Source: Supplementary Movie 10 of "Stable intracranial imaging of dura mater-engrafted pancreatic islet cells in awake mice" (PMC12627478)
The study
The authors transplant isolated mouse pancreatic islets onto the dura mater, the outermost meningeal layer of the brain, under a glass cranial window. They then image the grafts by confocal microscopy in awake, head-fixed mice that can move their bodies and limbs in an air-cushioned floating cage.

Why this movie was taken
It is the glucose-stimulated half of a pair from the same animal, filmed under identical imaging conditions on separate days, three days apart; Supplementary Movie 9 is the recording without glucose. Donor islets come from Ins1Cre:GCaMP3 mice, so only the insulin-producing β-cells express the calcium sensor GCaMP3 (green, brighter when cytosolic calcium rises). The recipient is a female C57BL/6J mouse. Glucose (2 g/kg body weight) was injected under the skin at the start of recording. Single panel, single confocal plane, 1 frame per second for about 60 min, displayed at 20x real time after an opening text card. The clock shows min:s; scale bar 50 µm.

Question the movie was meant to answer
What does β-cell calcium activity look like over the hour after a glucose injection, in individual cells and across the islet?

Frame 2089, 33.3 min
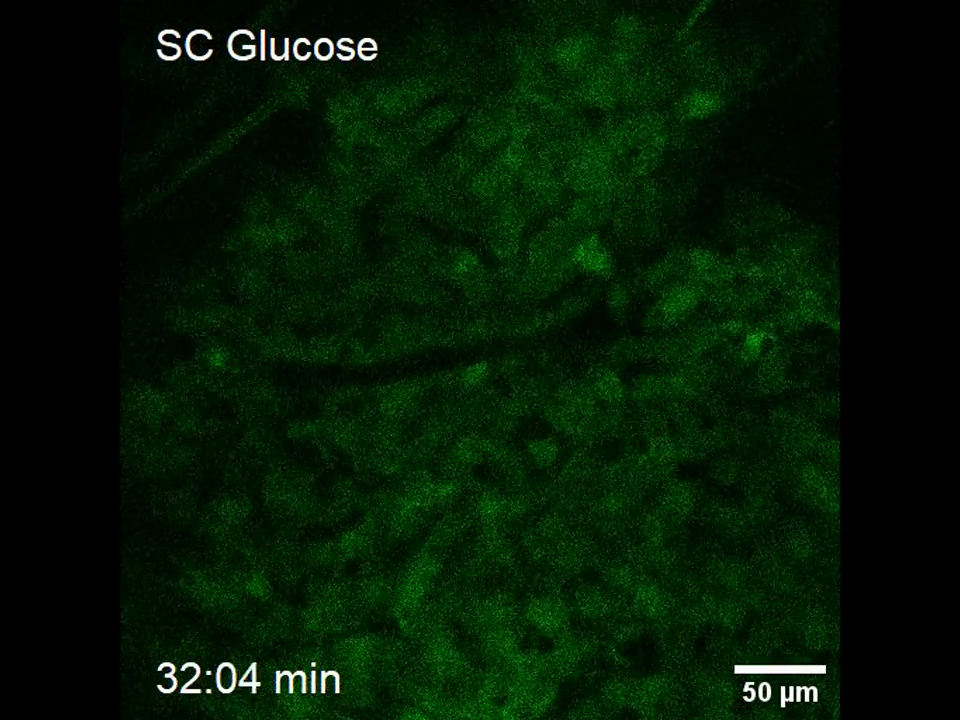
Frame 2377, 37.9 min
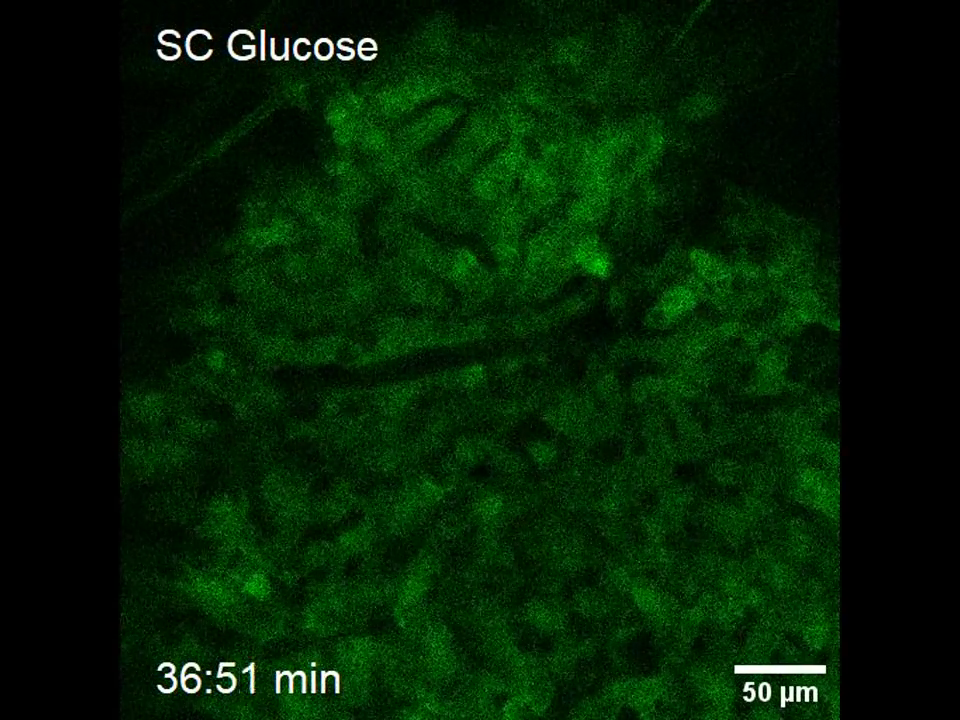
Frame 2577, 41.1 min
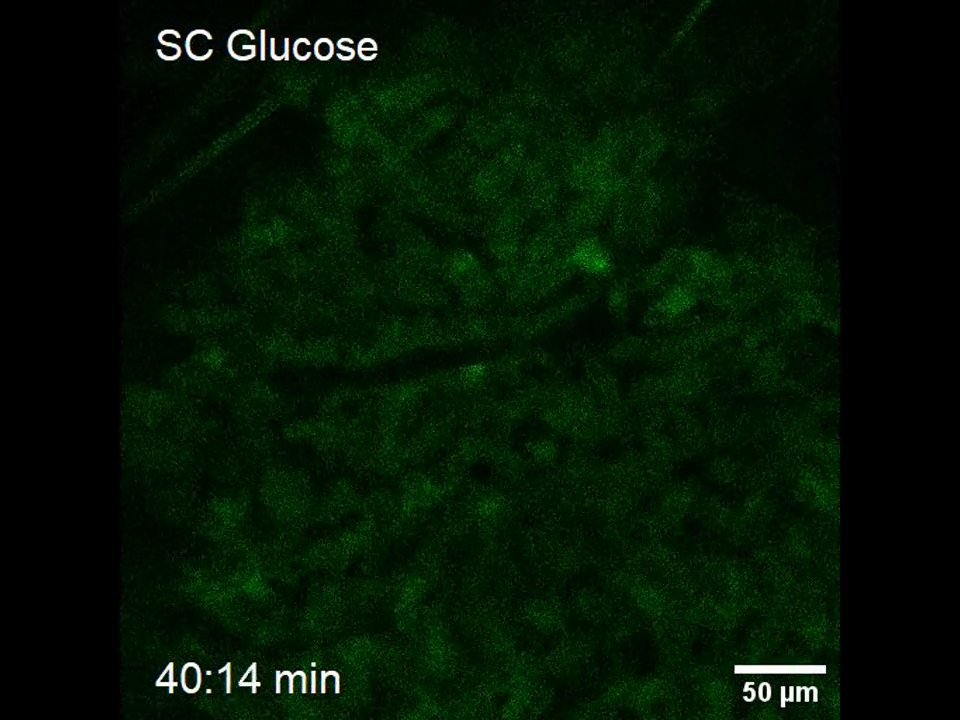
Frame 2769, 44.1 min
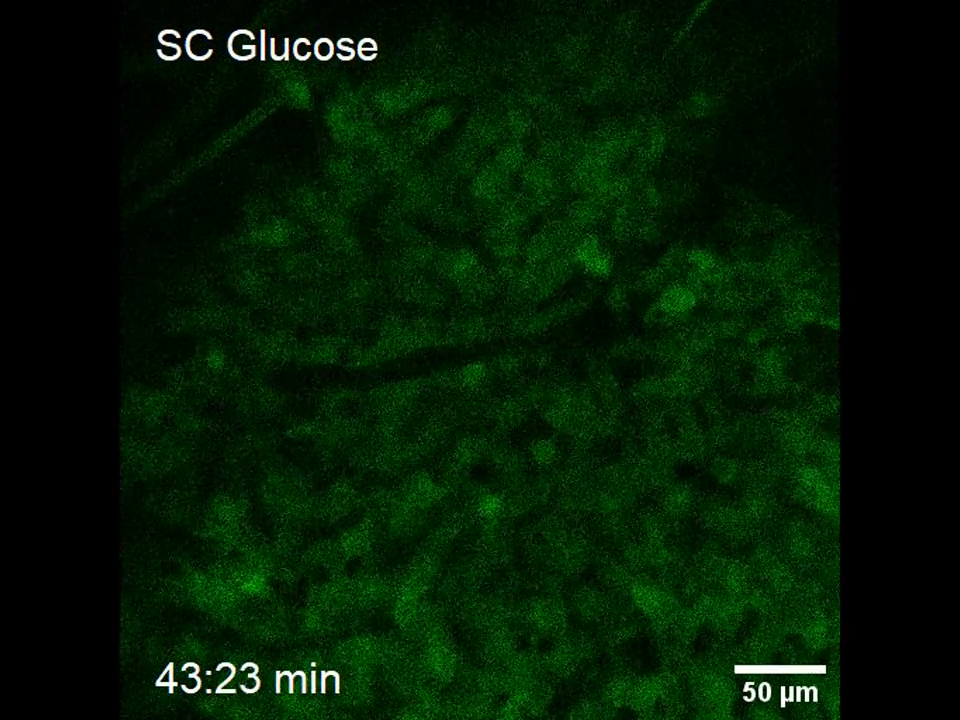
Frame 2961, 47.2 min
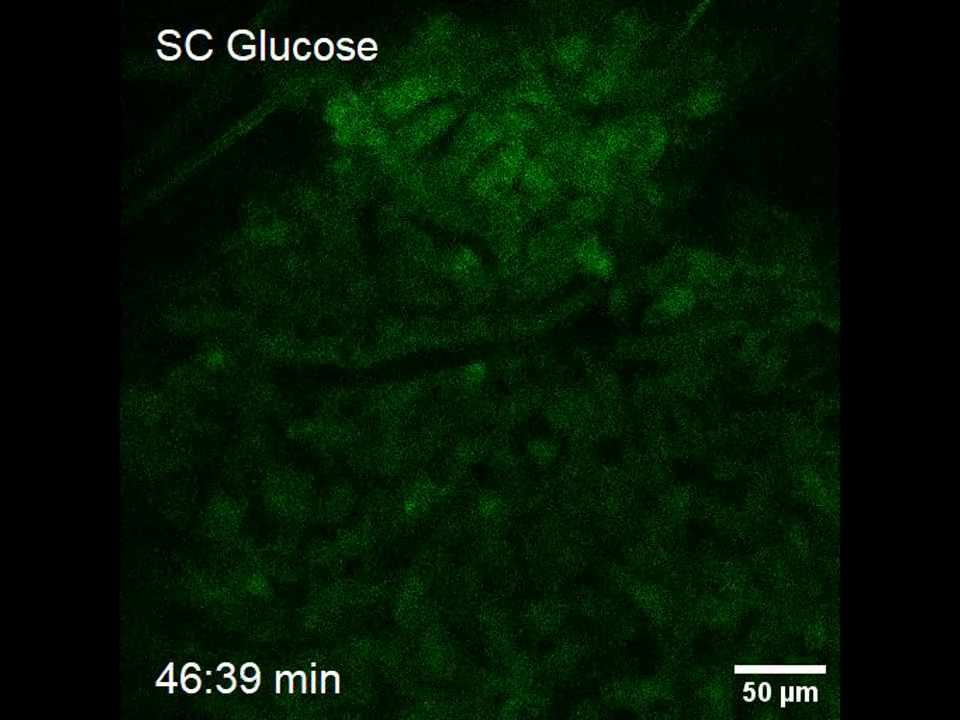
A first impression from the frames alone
The wait for the next burst appears to scale with the length of the burst just completed. Seen: the approximately 17 s and 30 s bursts were each followed by another within a minute. The 70-80 s burst at 45:01 was followed after about 2 min 25 s, bursts of 85-90 s after about 3 min, and the two-minute burst at 41:10 after about 3 min 40 s. Inference: a slow process seems to build up during firing and must recover, so the oscillator carries a memory of its last active phase. A strict clock would keep its interval. Metabolic or KATP-linked feedback, calcium store filling and Na/K pump activity are known candidates. A natural graft in an awake mouse could report this without any perturbation.

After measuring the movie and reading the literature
Three failed islet bursts preceded short rests
In two hour-long recordings of one islet graft, all three calcium bursts that failed across most of the imaged field were followed by the shortest rests of their hour, but among normal full bursts the rest did not clearly depend on the burst before it.

The reader's claim, that each rest scales with the burst just finished, did not pass its own test. Without the aborted bursts the relation is weak and non-significant in Movie 10 (r=0.26, p=0.31, n=17) and in Movie 9, the same graft without glucose (r=0.17, p=0.40, n=28). Seventeen bursts cannot exclude a moderate effect, and one analysis choice raised r to 0.5, but graded scaling is not shown. The reader's onset-to-onset intervals contain the burst and so correlate with it by construction (r=0.86).

What is seen is narrower. Three bursts failed early across most of the field, two in Movie 10 (28 and 40 s) and one in Movie 9 (19 s). All three were followed by the shortest rests of their hour (32, 25 and 9 s) and then by a full burst. The Movie 9 event is small and is missed at stricter thresholds. Two small bursts in the plotted basal trace of Fig. 6g look alike by eye but are not counted.

Several results limit this. Short bursts confined to one region were followed by ordinary rests in 5 of 7 cases, and moderately short whole-field bursts in Movie 9 had ordinary rests. Rests before the aborted bursts were ordinary, so lack of recovery does not explain why they failed. All three aborted bursts largely missed the lower left, so a regional false start, or one interrupted burst, stays open.

A reverse relation appeared after looking: between full bursts, short rests precede short bursts (Movie 9 r=0.60, p=0.001; Movie 10 r=0.46, p=0.095; pooled permutation p=0.0004). In Movie 10 it changes sign at one threshold and vanishes in two regions, and the full bursts after aborted ones break its simple form.

The inference, untested, is an ordinary relaxation oscillator: a failed burst hardly spends a slow reserve, so the next comes soon. A toy model shows that noise at burst start gives the reverse relation and noise at burst end gives the reader's; it was not fitted to the data. GCaMP cannot identify the reserve. Slow feedback and resetting in islet bursting models are already known (PMC3080843).

Motion, saturation and repeated frames do not explain the events at this sampling. The paper plots the traces but, in the text read, reports only period, amplitude, synchrony and plateau fraction. Overall: three events, one graft, an expected kind of behaviour.

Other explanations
1. Regional false start: part of the plane fires and fails to recruit the rest, and the following full burst is the delayed complete one (0.3, not exclusive). For: the lower left hardly joined in, 3 of 3 (0.35, 0.24, 0.06). Against: the other three regions reached 0.68-0.85 in Movie 10. Single plane; not settled.
2. Interrupted single burst (0.2). For: aborted + gap + next is followed by an ordinary rest (84, 83, 64 s). Against: in the sheets signal returns near baseline between the two and preceding rests are ordinary. Not settled; pharmacology or voltage needed.
3. Construction artefact of onset-to-onset interval: true for the reader's intervals (r=0.86); does not explain the short true rests.
4. Slow drift of period: unlikely; quadratic detrending leaves all-burst r=0.80 and full-burst r=0.32, p=0.21.
5. Motion or focus: unlikely, slow drift only, and the Movie 10 events appear in the 140-cell average of Fig. 6g; fast focus jumps were not tested separately.
6. Chance, or no memory in ordinary bursts: not excluded for duration to following rest (pooled p=0.11).

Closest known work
Nearest opened: PMC3080843 (Tabak et al. 2011; passages). Same: slow negative feedback ends and permits bursts; it states the method was applied to a pancreatic islet bursting model and used to predict phase-independent resetting, citing Watts et al. 2011, J Theor Biol (not opened). Differs: deterministic models. What is left as new: three spontaneous aborted bursts in an awake animal's graft, an example and not a new principle.
PMC5573301 (opened): glucose changes active-to-silent ratio and insulin changes period of islet calcium oscillations; averages, not burst by burst.
PMC8021717 (opened) and PMC3855743 (opened): slice calcium and voltage oscillations; no burst-to-rest relation in the passages read.
Not opened, hits only: PMC2793028 (silencing resets islet pattern), PMC8060555 and PMC8423363 (same statistic in REM sleep). Classic electrophysiology on prematurely ended plateaus is from memory and untested.

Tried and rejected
Burst area to following rest, full bursts: r=0.31, p=0.23 (Movie 10), 0.23, p=0.25 (Movie 9). Preceding rest to peak: r=-0.30 and 0.25, no consistent sign. Quadratic detrending. Serial burst correlation: none. Threshold grid (all). Four regions per movie: following-rest r from -0.14 to 0.31, none significant. Movies 5-7: too few cycles. Ten searches found no burst-by-burst burst-to-rest measurement in islets in vivo, but cover only PMC titles and abstracts.

